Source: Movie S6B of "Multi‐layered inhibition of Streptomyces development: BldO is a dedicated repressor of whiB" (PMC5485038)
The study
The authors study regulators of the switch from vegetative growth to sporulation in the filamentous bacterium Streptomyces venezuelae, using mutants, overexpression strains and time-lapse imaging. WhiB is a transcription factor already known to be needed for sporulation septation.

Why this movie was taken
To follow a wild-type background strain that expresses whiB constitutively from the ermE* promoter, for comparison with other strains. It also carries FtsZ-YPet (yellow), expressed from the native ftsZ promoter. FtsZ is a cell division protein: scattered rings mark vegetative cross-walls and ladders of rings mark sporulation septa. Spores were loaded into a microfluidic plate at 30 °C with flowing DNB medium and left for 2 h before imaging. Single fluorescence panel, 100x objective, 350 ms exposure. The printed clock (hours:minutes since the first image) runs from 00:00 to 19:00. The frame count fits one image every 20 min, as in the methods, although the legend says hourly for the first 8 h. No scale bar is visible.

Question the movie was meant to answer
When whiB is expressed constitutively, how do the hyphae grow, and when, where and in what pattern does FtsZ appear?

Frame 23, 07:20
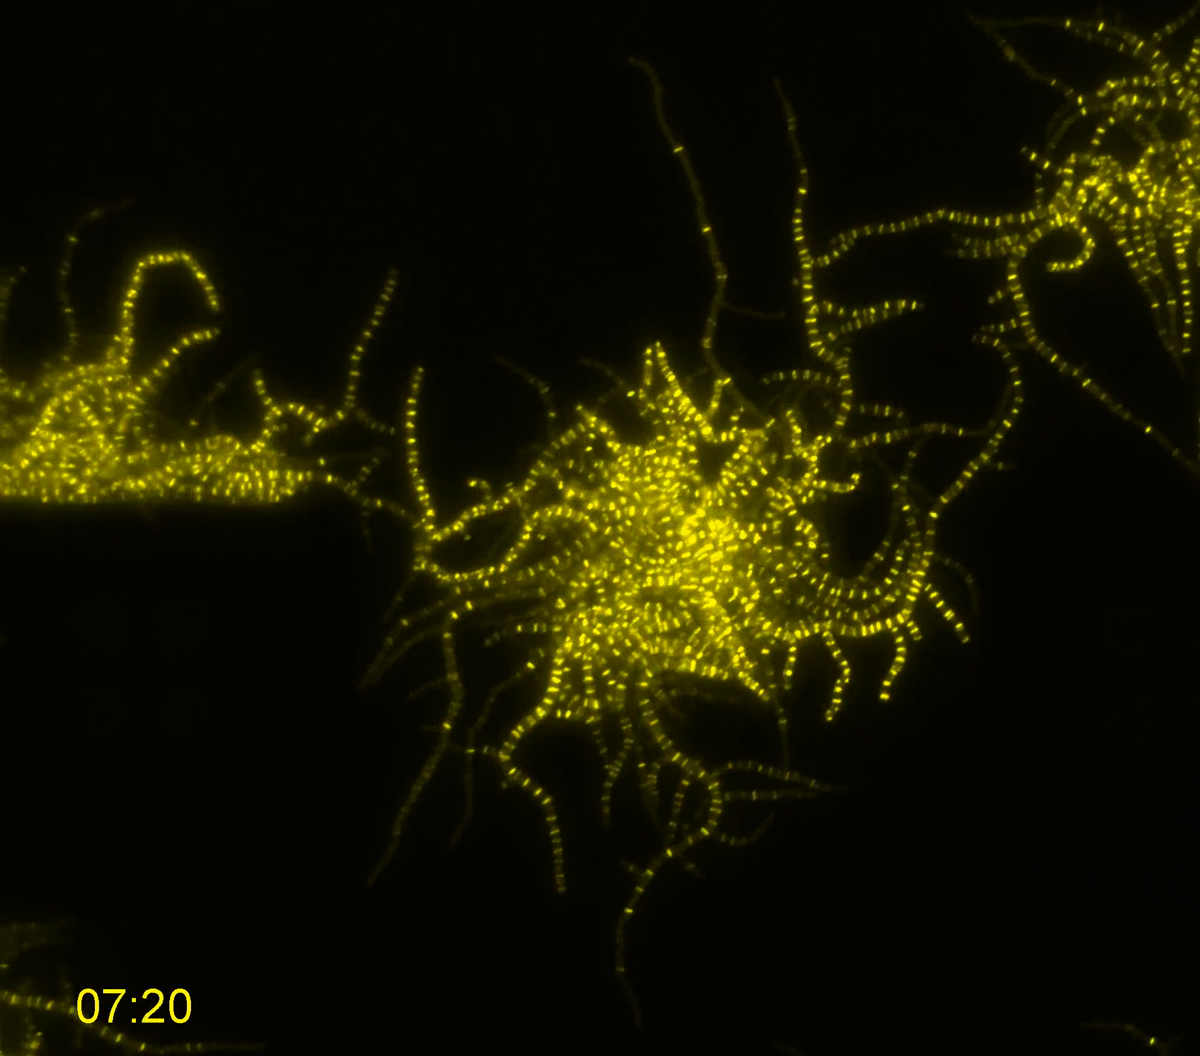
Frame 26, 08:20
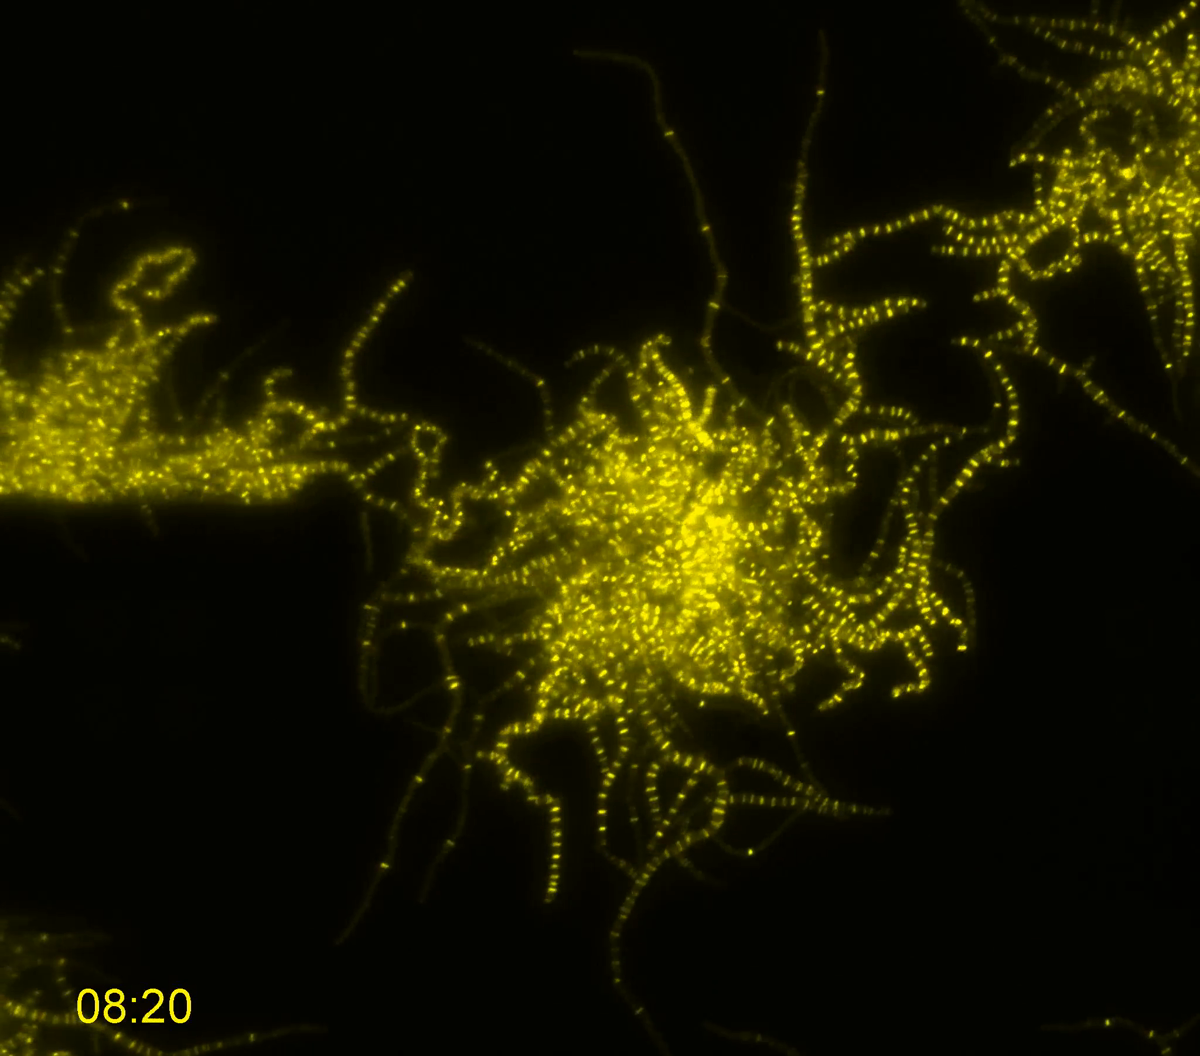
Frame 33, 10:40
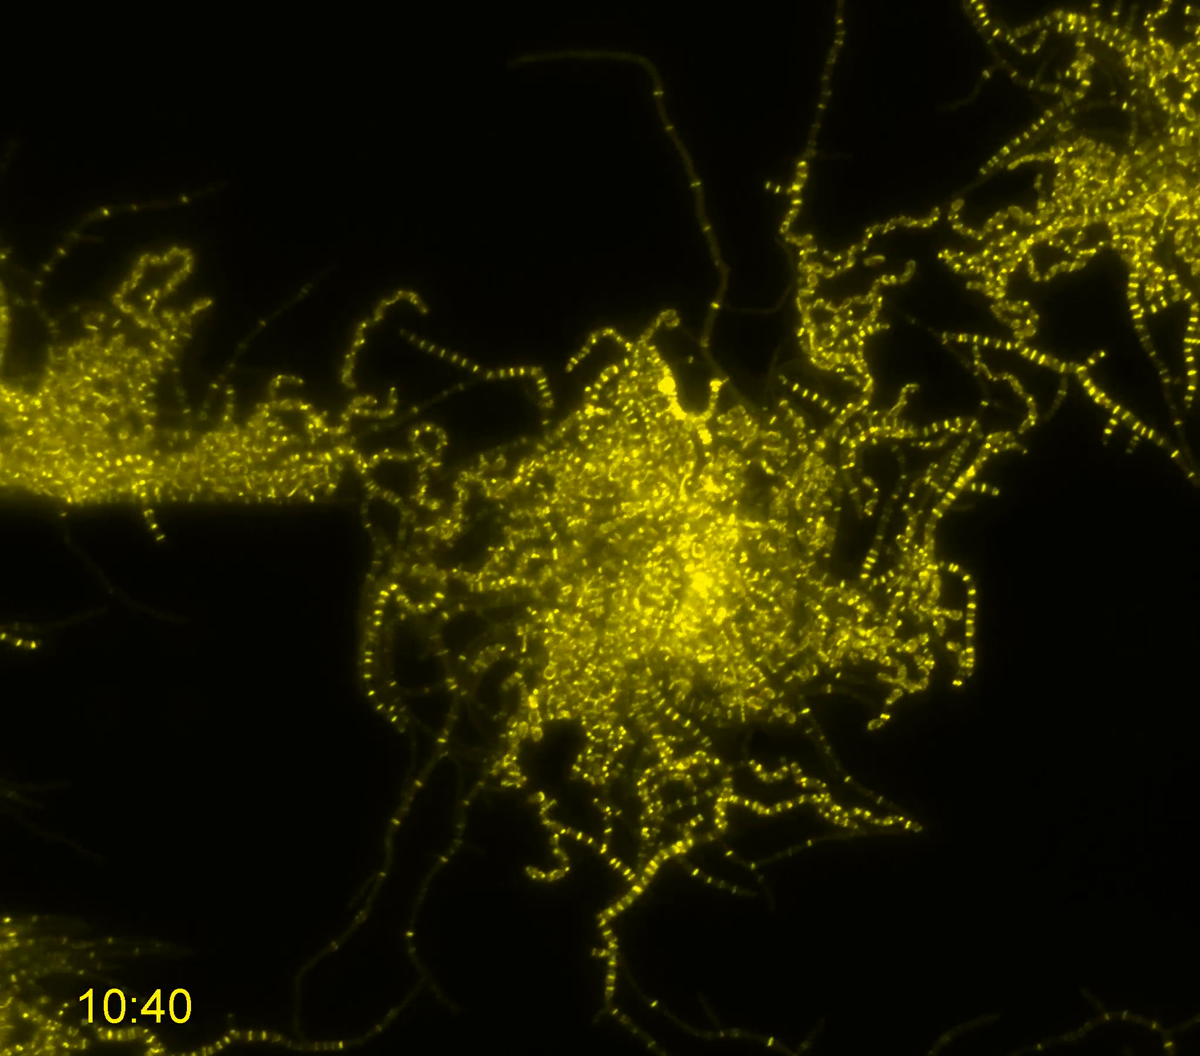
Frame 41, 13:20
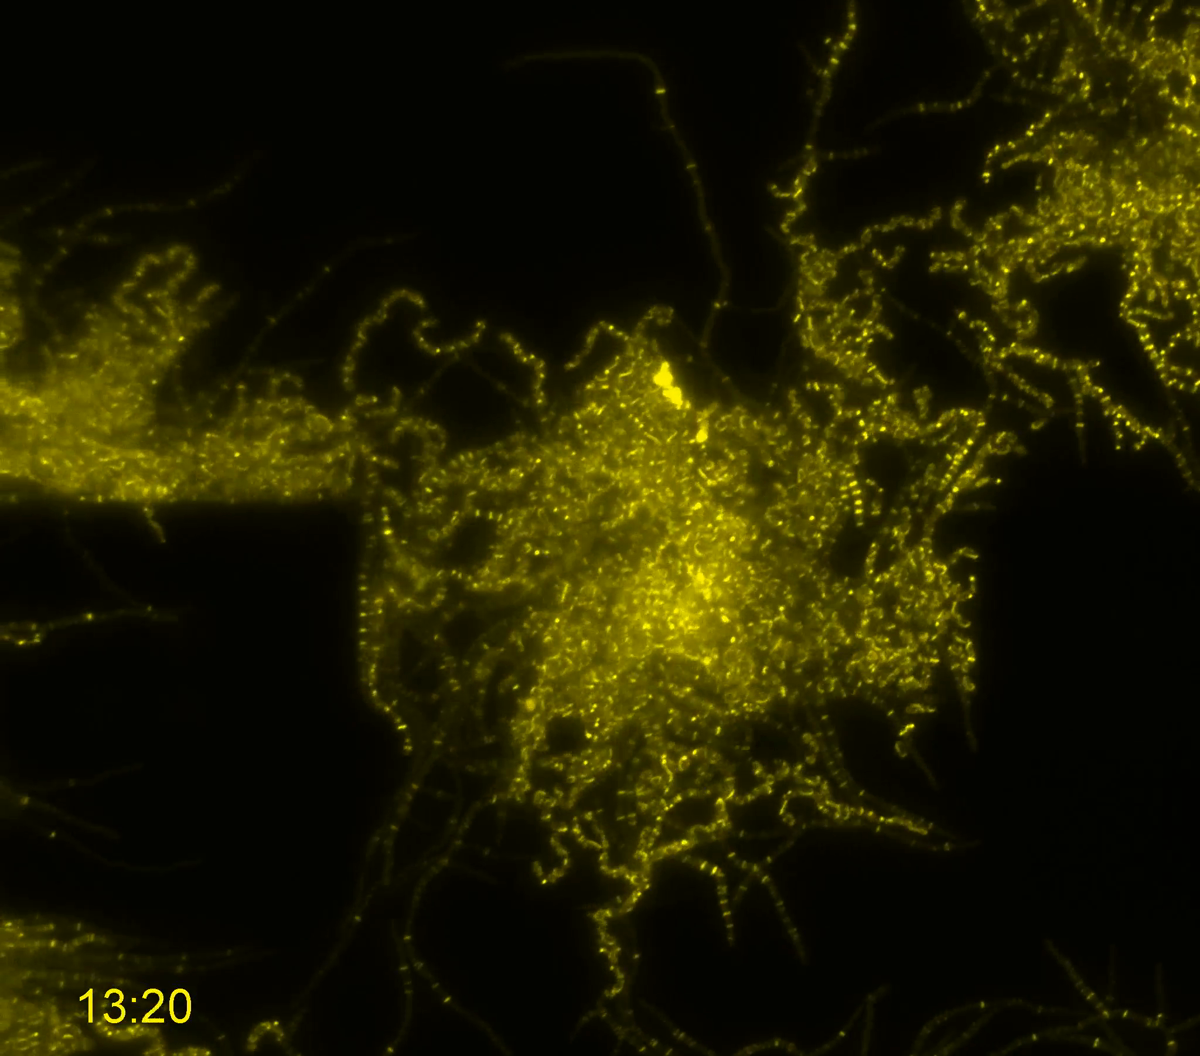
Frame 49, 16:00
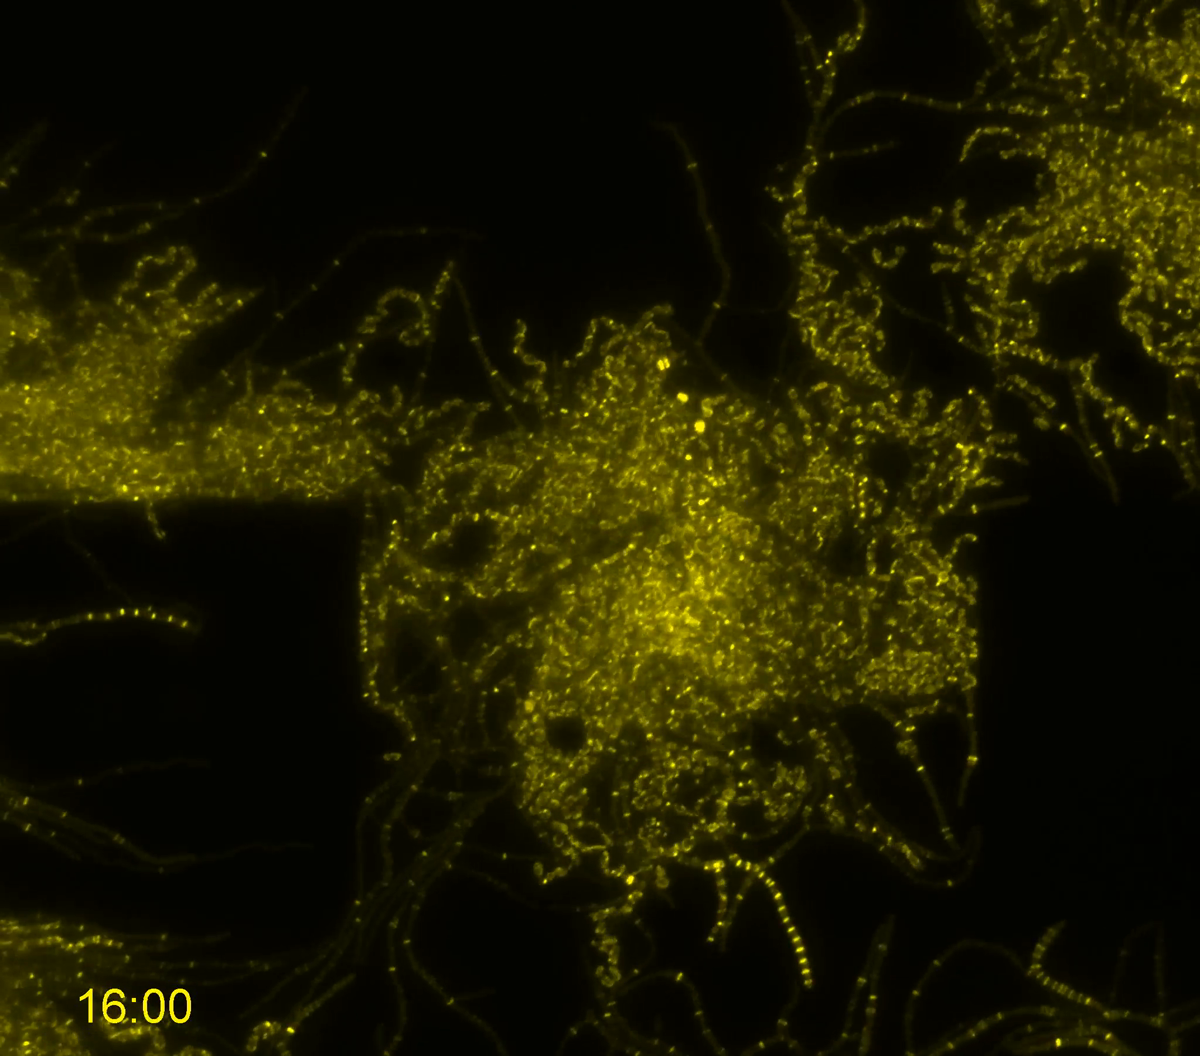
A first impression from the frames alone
Abrupt zigzag folding and breakage may be snapping separation of neighbouring compartments. Seen: straight laddered hyphae become sharply kinked within one 20 min interval, often in alternating directions, and two open gaps at a kink (by 13:00 and 19:00). Established: several actinobacteria separate daughters by sudden fracture of the outer wall at the septum, leaving a one-sided hinge. Inference: the zigzags may be many such one-sided fractures along one hypha, storing and releasing wall stress, instead of passive bending at weak joints. The notes reach a hinge idea but do not consider active snapping. A 20 min interval cannot resolve the speed.

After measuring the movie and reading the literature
Spore chains kink into hinged zigzags
When these filamentous bacteria turn into spore chains, straight filaments become angular zigzags as neighbouring compartments part on one side and stay joined on the other, which fits a snapping separation already described in this same species in 2016.

This movie cannot show snapping itself: at 20 min per frame neither the speed, the fracture side nor stored tension is testable. What it shows is that laddered hyphae become angular chains.

I followed six laddered hyphae at the sites named. All six became kinked at joints and two opened a gap. The clearest is the left arm: its end-to-end/contour ratio is 0.97 in frames 20-23 and 0.39 at frame 24, with four bends above 35 deg where there were none. It is also the only one of six that went most of the way in one measured step. Two flank ladders took two steps (0.99, 0.89, 0.82 and 0.96, 0.85, 0.68), a third was missed by the bend threshold, and the ladder above the arm sagged (0.98 to 0.90) before breaking at frame 40. The late ladder bent, nearly straightened, then zigzagged. Two unladdered controls stayed at 0.96-0.98 with no bends above threshold.

The DIC movie of the same field shows what the kinks are: straight compartments touching at one corner and gaping on the other side, later rounding into spores. That is seen. That a one-sided wall connection holds them is inferred.

Pushing is the main rival. Three of six ladders touch another hypha when they kink, so pushing may act there; the left-arm hook and two flank ladders kink in open space. Kinked chains also appear in wild type, bldO and whiA-overexpressing strains, 3 of 3, so whiB is not the cause. In wild type, two ladders in a tight bundle stayed aligned, so not every ladder folds.

The reader's idea is credible mainly because it is already published. Zhou, Halladin and Theriot (2016, PMC4999543) found S. venezuelae spore separation "fast and hinged", saw a "chain reaction" along hyphae, proposed tension build-up, and showed hinges by SEM. A later cryo-tomography paper takes V snapping as the Streptomyces mechanism (PMC7541840).

The source paper says only that sporulation septation leads to constriction and cell-cell separation; Fig. 3C contains folded chains without comment, and Fig. S1 does not show this strain. The finding is real, its active-snapping cause is likely (about 0.85) but untested here, and it is already known. What is left is that the same angular chains follow early, regulator-driven ladders.

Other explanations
1) Passive bending at weakened joints, by flow (6 psi) or neighbours. For: 3 of 6 ladders touch another hypha around the time they kink (late ladder, ladder above the arm, flank 3); the first two bend with the contact, and the ladder above the arm was already bent by frame 34. Against: 3 of 6 (left arm hook, flank 1, flank 2) kink in open space; bends of both signs occur in one chain; 2 of 2 unladdered controls in the same chamber stay smooth. Those controls do not exclude flow acting on joints that are weak only in ladders. About 0.10 as main cause; likely a contributor. 2) Gradual enzymatic separation over minutes with slackening. For: growth of kinks over several frames, and sampling cannot exclude it. Against: corner-hinged joints before rounding. About 0.04. 3) Artefact (drift, focus, missing frames, display): <0.01. 4) Lysis: compartments remain intact and round up, <0.01. 5) Specific to whiB overexpression: not so, since kinked chains occur in 3 of 3 other strains.

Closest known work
PMC4999543 (Zhou, Halladin, Theriot 2016, mBio), opened. Same: S. venezuelae, sporulating hyphae, microfluidic chamber (B04A named in methods), fast hinged separation, several sites snapping together or in rapid succession, tension build-up proposed, asymmetric hinges by SEM. Differs: spent medium to induce sporulation, 5-min and fast phase contrast, no FtsZ label, no whiB overexpression. PMC7541840 (S. albus cryo-ET 2020), opened by keyword: cites Zhou for V snapping of aerial hyphae. Left as new: only that hinged, angular chains also form from early, regulator-driven ladders.

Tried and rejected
Drift and repeated frames. whiB-specific effect. "All ladders fold in one step": rejected by my own traces, 1 of 6 measured. Pushing as sole cause: rejected for 3 of 6, not for the other 3. Bend count is unreliable for short chains: it missed flank 3 and alternating joints in the late chain at frame 55. Searches for Nocardia zigzags and corynebacterial hinges gave nothing closer.

